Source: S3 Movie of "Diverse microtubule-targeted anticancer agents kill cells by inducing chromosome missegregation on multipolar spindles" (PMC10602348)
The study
The authors examine how microtubule-targeted cancer drugs act on dividing human cells, following mitotic spindles, chromosomes and the fate of daughter cells by timelapse microscopy.

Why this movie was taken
It is one of four example movies of individual cell divisions from 72-hour timelapse imaging. The cells are MCF10A human breast epithelial cells with doxycycline-inducible Plk4, whose overexpression amplifies centrosomes. They stably express histone H2B-mNeonGreen (green, chromosomes/DNA) and mScarlet-tubulin (red, microtubules). In this experiment cells were treated with 1 nM paclitaxel or 1 nM vinorelbine, with or without 2 μg/mL doxycycline, or with vehicle; which condition this cell received is not stated. There is a single panel. The methods give five z-planes 2 μm apart, taken every 4 to 5 min with a 40x objective; whether the movie keeps every time point is not stated. No clock or scale bar is visible in the first and last frames.

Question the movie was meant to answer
How is the spindle organised as a cell goes through mitosis, and how are the chromosomes and the cell divided?

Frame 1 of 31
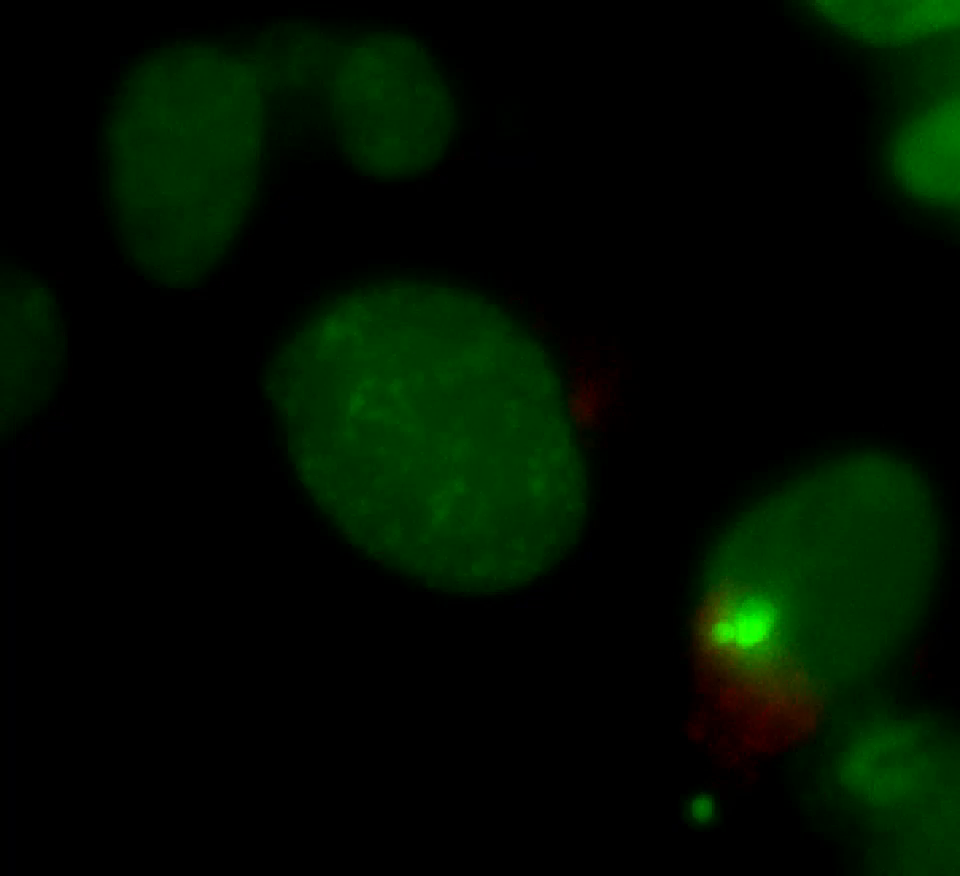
The cell at the centre is still in interphase, probably late G2 or just entering prophase: its H2B-labelled chromatin fills a large, smooth-edged oval nucleus, with only slightly brighter clumps and short threads that may be the start of condensation. Beside the nucleus, tubulin gathers in one faint focus, probably around the centrosomes, where microtubules are nucleated; centrosome number can't be counted from it. The rest of the microtubule array is too dim to see at this display setting, so its absence is not evidence of depolymerisation.

Normally, two duplicated centrosomes separate and, once the nuclear envelope breaks down, organise a bipolar spindle. Kinetochores attach sister chromatids to opposite poles, the spindle checkpoint delays anaphase until they are attached, and the midzone helps position the cleavage furrow. Plk4 overexpression can add centrosomes and so extra poles, while low paclitaxel (stabilising) or vinorelbine (destabilising) can disturb how poles form and focus. This cell's treatment is unknown, so the test is how many poles it builds and how many chromosome masses and daughters result.

The neighbouring nuclei are also in interphase. Compact, intense H2B bodies in tubulin-rich material against one of them are probably remains of a dying cell, although a condensed micronucleus is possible.

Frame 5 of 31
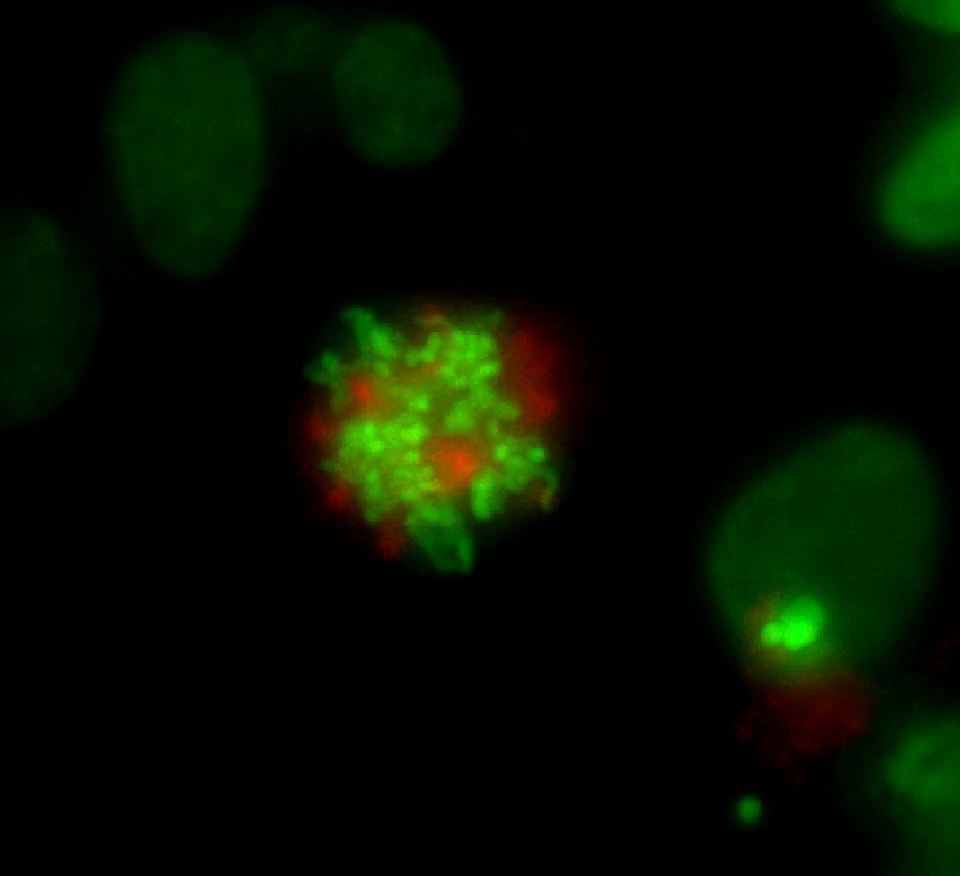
The cell has gone through prophase into prometaphase and is building a spindle from many tubulin foci. H2B-labelled chromatin first condensed into beads and threads, many against the nuclear rim, while tubulin built up beside the original focus and also on the far side of the nucleus, as mitotic kinases probably raised nucleation at the centrosomes. Just before breakdown, about eight separate tubulin foci lay along the nucleus, which was indented beside some of them; in other cells, dynein on the envelope pulls on microtubules and helps tear it.

By the next recorded frame the envelope has evidently broken down: individual chromosomes lie scattered, with about eight tubulin patches among and around them and no metaphase plate. Foci already separate before breakdown favour extra centrosomes, but drug-induced acentrosomal asters or fragmented poles remain possible without a centriole marker, and some patches may not be full poles. These foci may still cluster, so the final pole number is open.

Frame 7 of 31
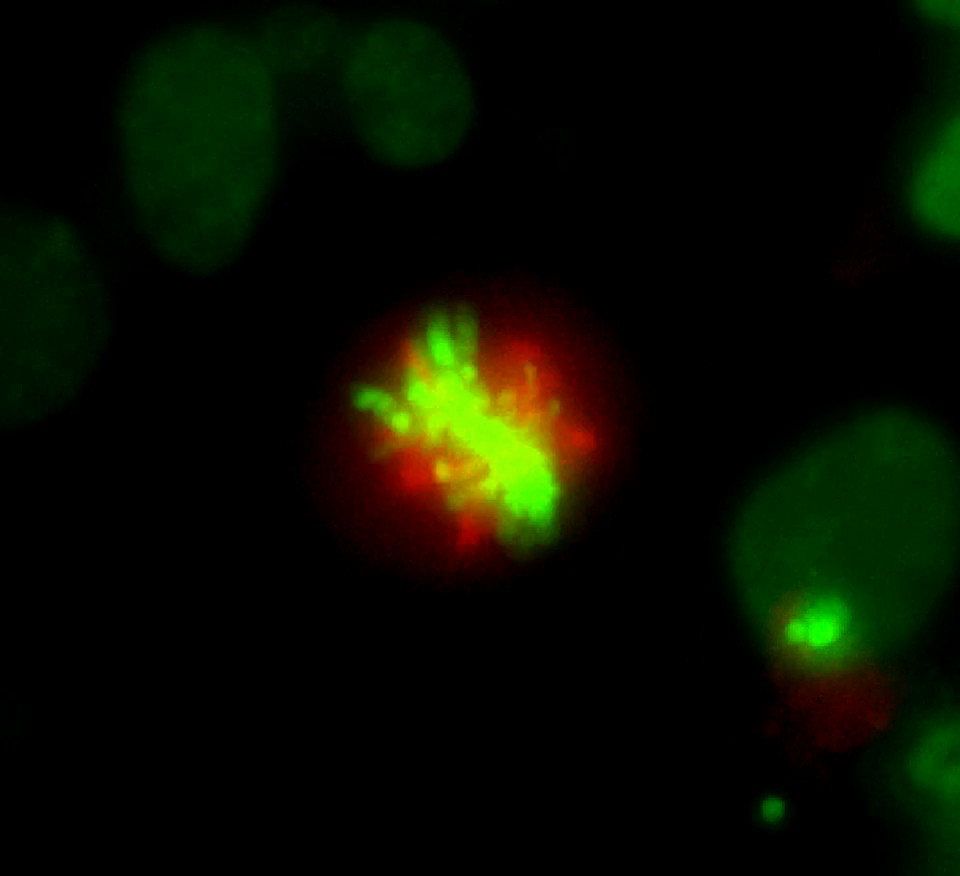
The spindle is pulling the scattered chromosomes together while it still has several poles. Microtubules first gathered the chromosomes into a central mass whose H2B-labelled arms radiated like spokes between six tubulin foci, fewer than the patches seen at envelope breakdown, so clustering has probably begun. The spokes fit kinetochores being captured by different neighbouring poles, so that chromosomes line up between each pair.

By the next recorded frame, most chromosomes form one thick, slanted plate, with two main tubulin foci on each side, while its forked end encloses a weaker tubulin patch that may be a fifth pole. The array is therefore becoming roughly two-sided, perhaps because poles on the same side are being drawn together. In other cells, dynein and the kinesin-14 HSET cluster extra poles this way, but the foci here remain separate, and a flattened z-view could shift their apparent spacing.

Chromosomes projecting from the plate toward the poles are not yet aligned, so the checkpoint is probably still active. In other cells multipolar prometaphases carry many merotelic attachments, one kinetochore held by two poles, which the checkpoint does not detect (PMC2719800).

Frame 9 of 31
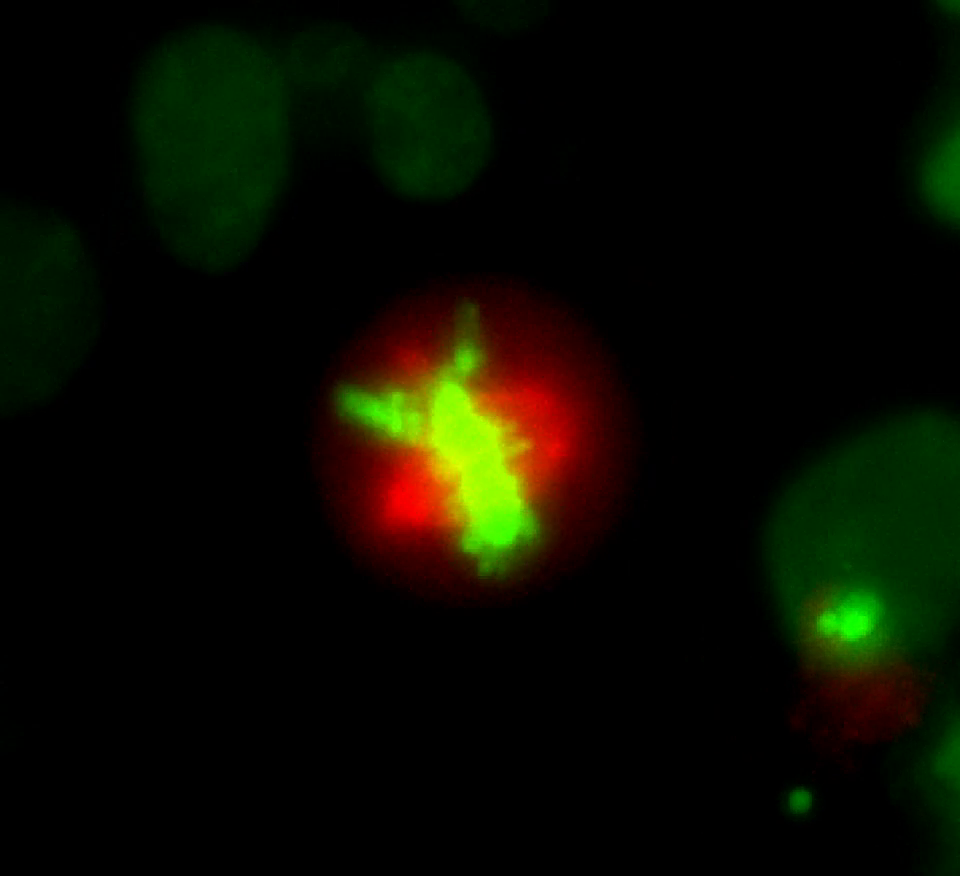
The spindle is clustering its poles, from about five down to three. The two tubulin foci on one side of the plate close up, then fuse into a single compact pole. The pair on the opposite side draws together into one broad pole, although two centres may still lie unresolved within it. This supports the clustering suggested earlier, with minus-end motors such as dynein and HSET as likely drivers, though a flattened z-view could make stacked poles look fused.

The weak focus in the fork stays separate, so it now looks like a true third pole. The chromosomes have sorted into a Y around it: a thick plate between the two strong poles, a shorter arm between the third pole and the compact one, and a thin, sparse arm between the third pole and the broad one. Each arm is probably a metaphase plate shared by two neighbouring poles, and the weaker pole probably holds fewer kinetochores. Fewer chromosomes project toward the poles, so alignment is improving, but no sister chromatids have visibly separated.

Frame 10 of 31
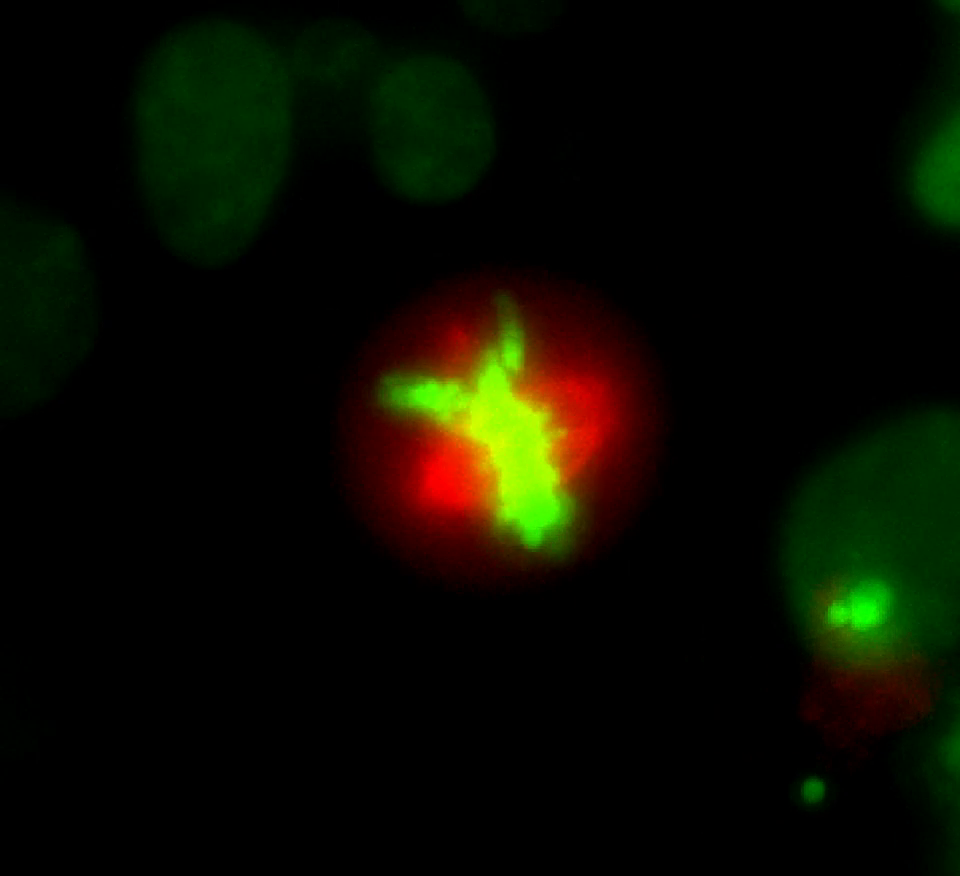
The spindle holds its three-pole arrangement over this interval, and the cell is still in a multipolar metaphase. The Y of H2B-labelled chromatin keeps the same three arms around the same tubulin poles. The weak third pole has not moved closer to either strong one, so clustering has stalled, at least for now. That probably reflects a balance: chromosomes attached between the third pole and each neighbour hold the poles apart against the motors that would draw them together. The broad pole is still wide and uneven, so it may still contain two centres.

Alignment is slightly better, since the chromosomes projecting from the thick plate toward the broad pole are shorter and the arms are more compact, although a small rotation could contribute. No sister chromatids have separated, so anaphase has not begun. The checkpoint may still be waiting on a few unattached kinetochores, but it does not count poles, so three poles alone would not block anaphase.

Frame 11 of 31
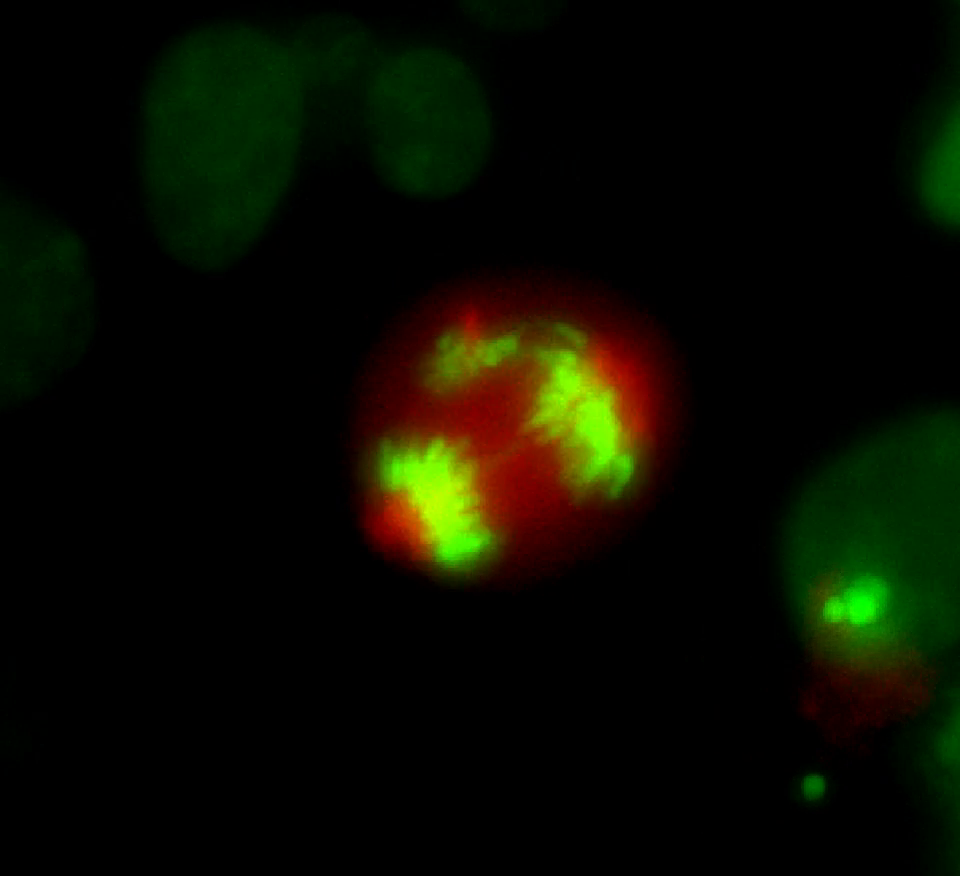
The cell has entered a three-way anaphase: between these two recorded frames the Y of chromosomes splits into three H2B-labelled masses, each moving toward its own tubulin pole. Checkpoint silencing has evidently let APC/C activate separase, which cuts cohesin, without waiting for the spindle to become bipolar. Each arm of the Y opens between its two poles, supporting the idea that it was a plate shared by them. Two sets of sisters are thus being dealt into three lots, so unequal, aneuploid sets are almost unavoidable; the third pole, with the sparsest arms, gets the smallest mass.

Chromosome arms trail toward the centre, and a faint H2B thread spans the two large masses, probably a lagging chromatid or stretched bridge from a merotelic attachment or unresolved DNA. Fainter chromatin also nearly joins the third mass to the broad pole's mass. Tubulin now fills the space between the masses, probably as midzone microtubules, and the cell is lengthening slightly, but no furrow has formed, so the number of daughters remains open.

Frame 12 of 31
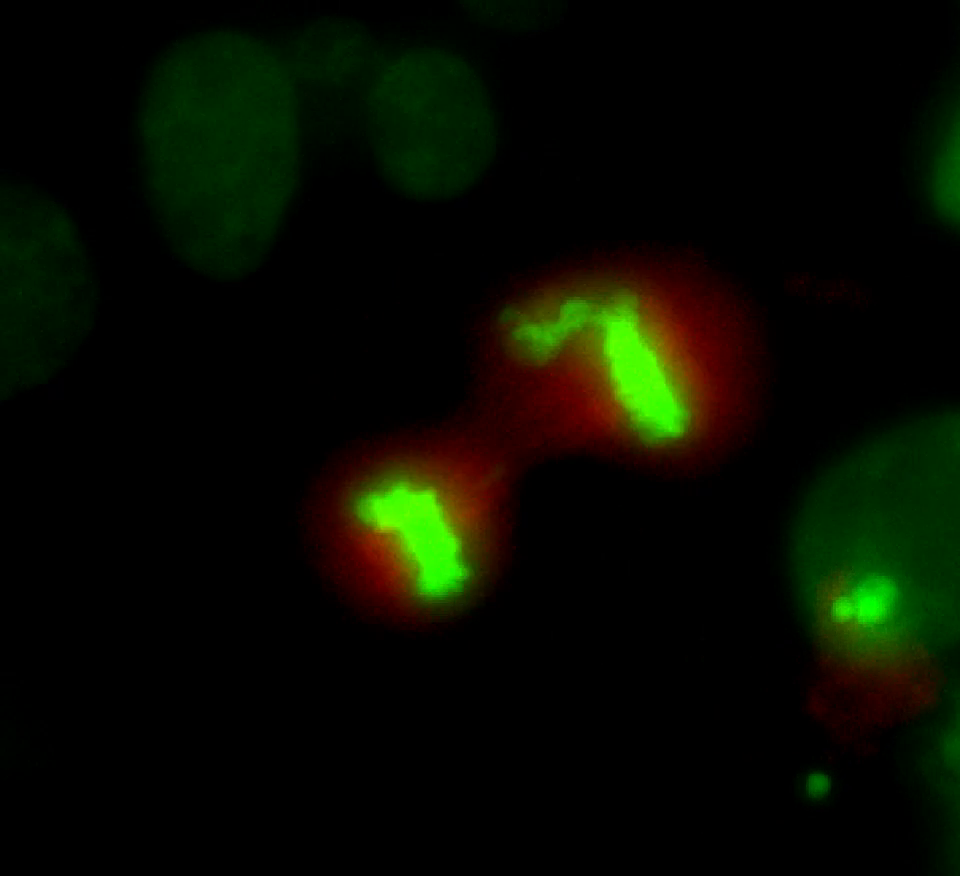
The cell is now in late anaphase to early telophase and has begun dividing in two, even though the chromosomes separated three ways. A furrow has pinched in from both sides, leaving the compact pole's H2B-labelled mass in one lobe and the broad and third poles' masses together in the other. The compact pole's set has moved far from both others, while the third set has moved closer to the broad pole's and is now joined to it by a continuous strand of chromatin. With little separation and few chromosomes between those two, there were probably too few midzone microtubules to activate RhoA for a second furrow.

If this holds, most chromosomes are still shared between two daughters, which softens my three-lot prediction. Sisters from the thin arm, however, end up in the same lobe, a gain there and a loss in the other. Chromatin has compacted into smooth bars, and the polar tubulin foci are dimmer as the spindle winds down. A faint streak near the neck may be the earlier H2B thread. The lobes remain connected.

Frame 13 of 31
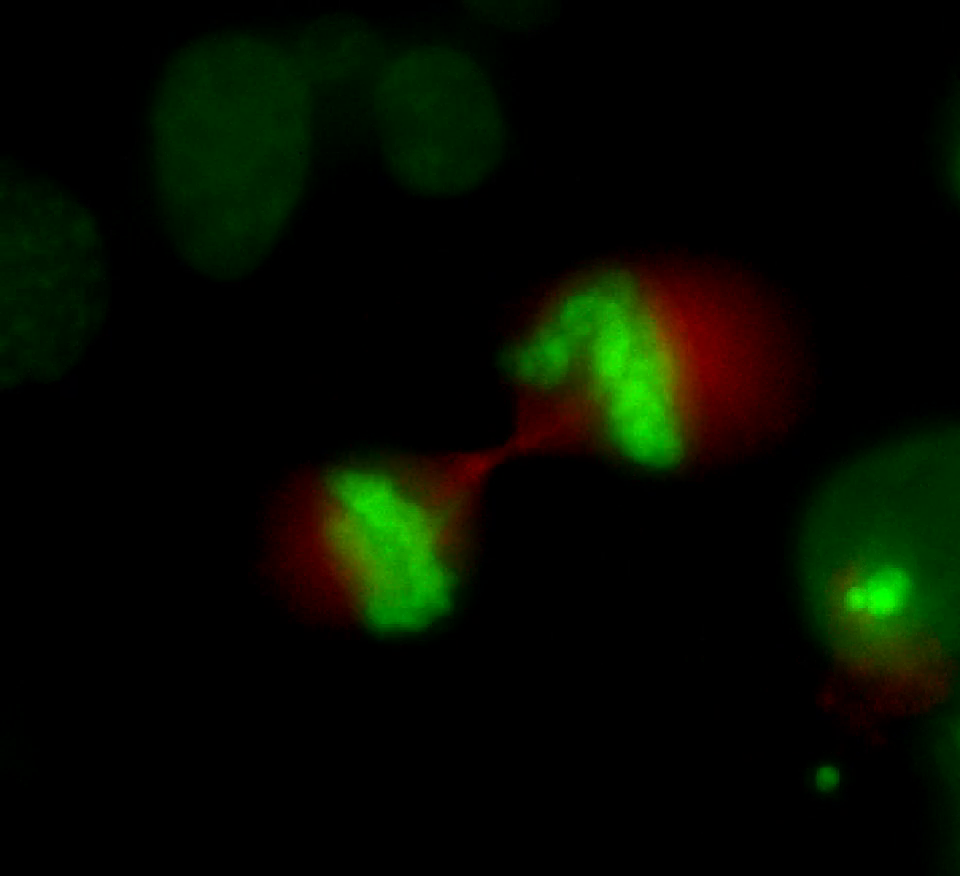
The cell is now in telophase and has almost finished splitting into two daughters. The actomyosin ring has probably closed most of the way, since the broad neck is now a thin bridge. Midzone microtubules, squeezed together by the furrow, converge there into a tubulin bundle that is probably becoming the midbody, where abscission would later occur.

The third pole's chromosomes stay joined to the broad pole's set and fill out into one hooked, continuous H2B-labelled mass, and no furrow has formed between them. This supports a two-way division with three poles' chromosomes in two daughters, though the hook may still yield a lobed nucleus or a micronucleus.

Both masses are wider, softer and dimmer while neighbouring nuclei keep their brightness, so chromatin is probably decondensing as Cdk1 substrates lose their phosphates; envelope reassembly can't be seen. Faint H2B signal extends from the compact pole's mass toward the bridge, perhaps the earlier thread retracting. No clear chromatin spans the neck, although a very thin bridge could be missed.

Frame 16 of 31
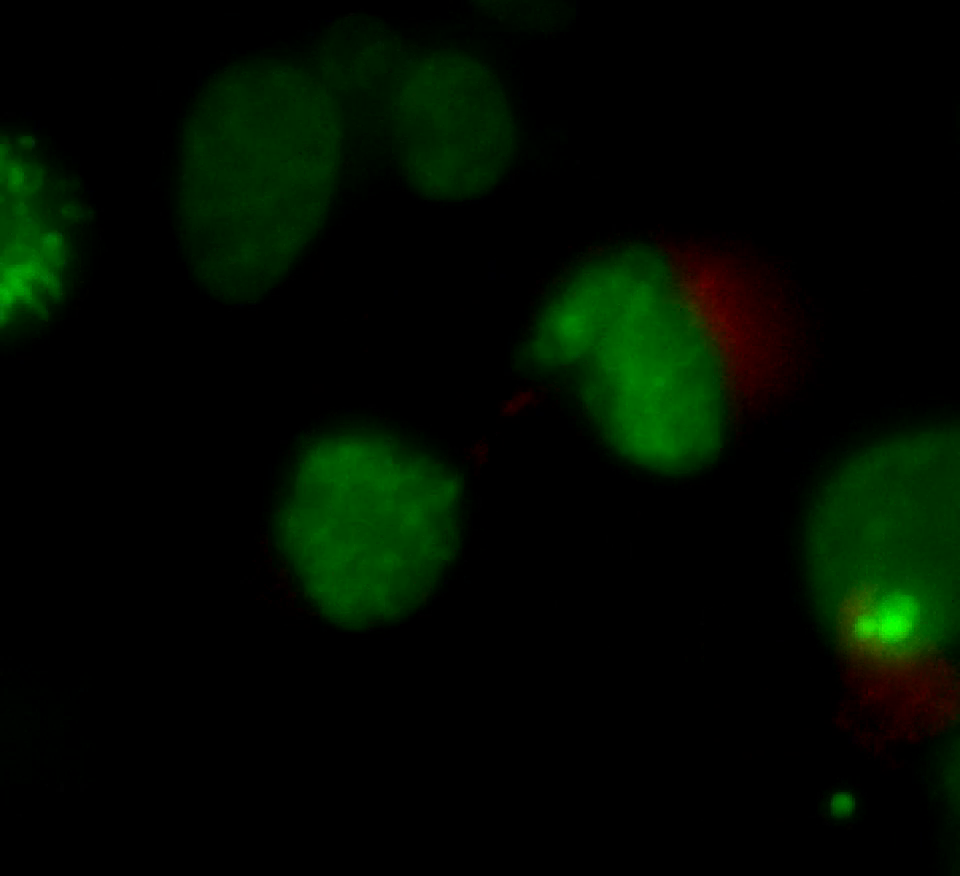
The two daughters are leaving mitosis and rebuilding interphase nuclei. Their H2B-labelled chromatin loses its chromosome texture, dims and spreads into larger, smoother bodies, as expected when chromosomes decondense and new nuclei swell by importing protein. The compact pole's bar becomes one rounded nucleus, though turning of the disc toward the viewer may exaggerate the growth. The other daughter keeps the hook as a folded, two-lobed nucleus with a dense spot in the smaller lobe. The third pole's chromosomes were therefore probably enclosed with the broad pole's, rather than in a separate micronucleus.

The bridge microtubules thin to two short tubulin segments flanking a gap, which suggests a midbody; dense packing, dimness or early severing could explain the gap, so abscission is unproven. Tubulin fades faster around the rounded nucleus, probably as that daughter flattens first.

A neighbour at the edge condenses its chromatin into threads, then scattered chromosomes, entering its own mitosis with no visible tubulin, perhaps because its reporter level is low.

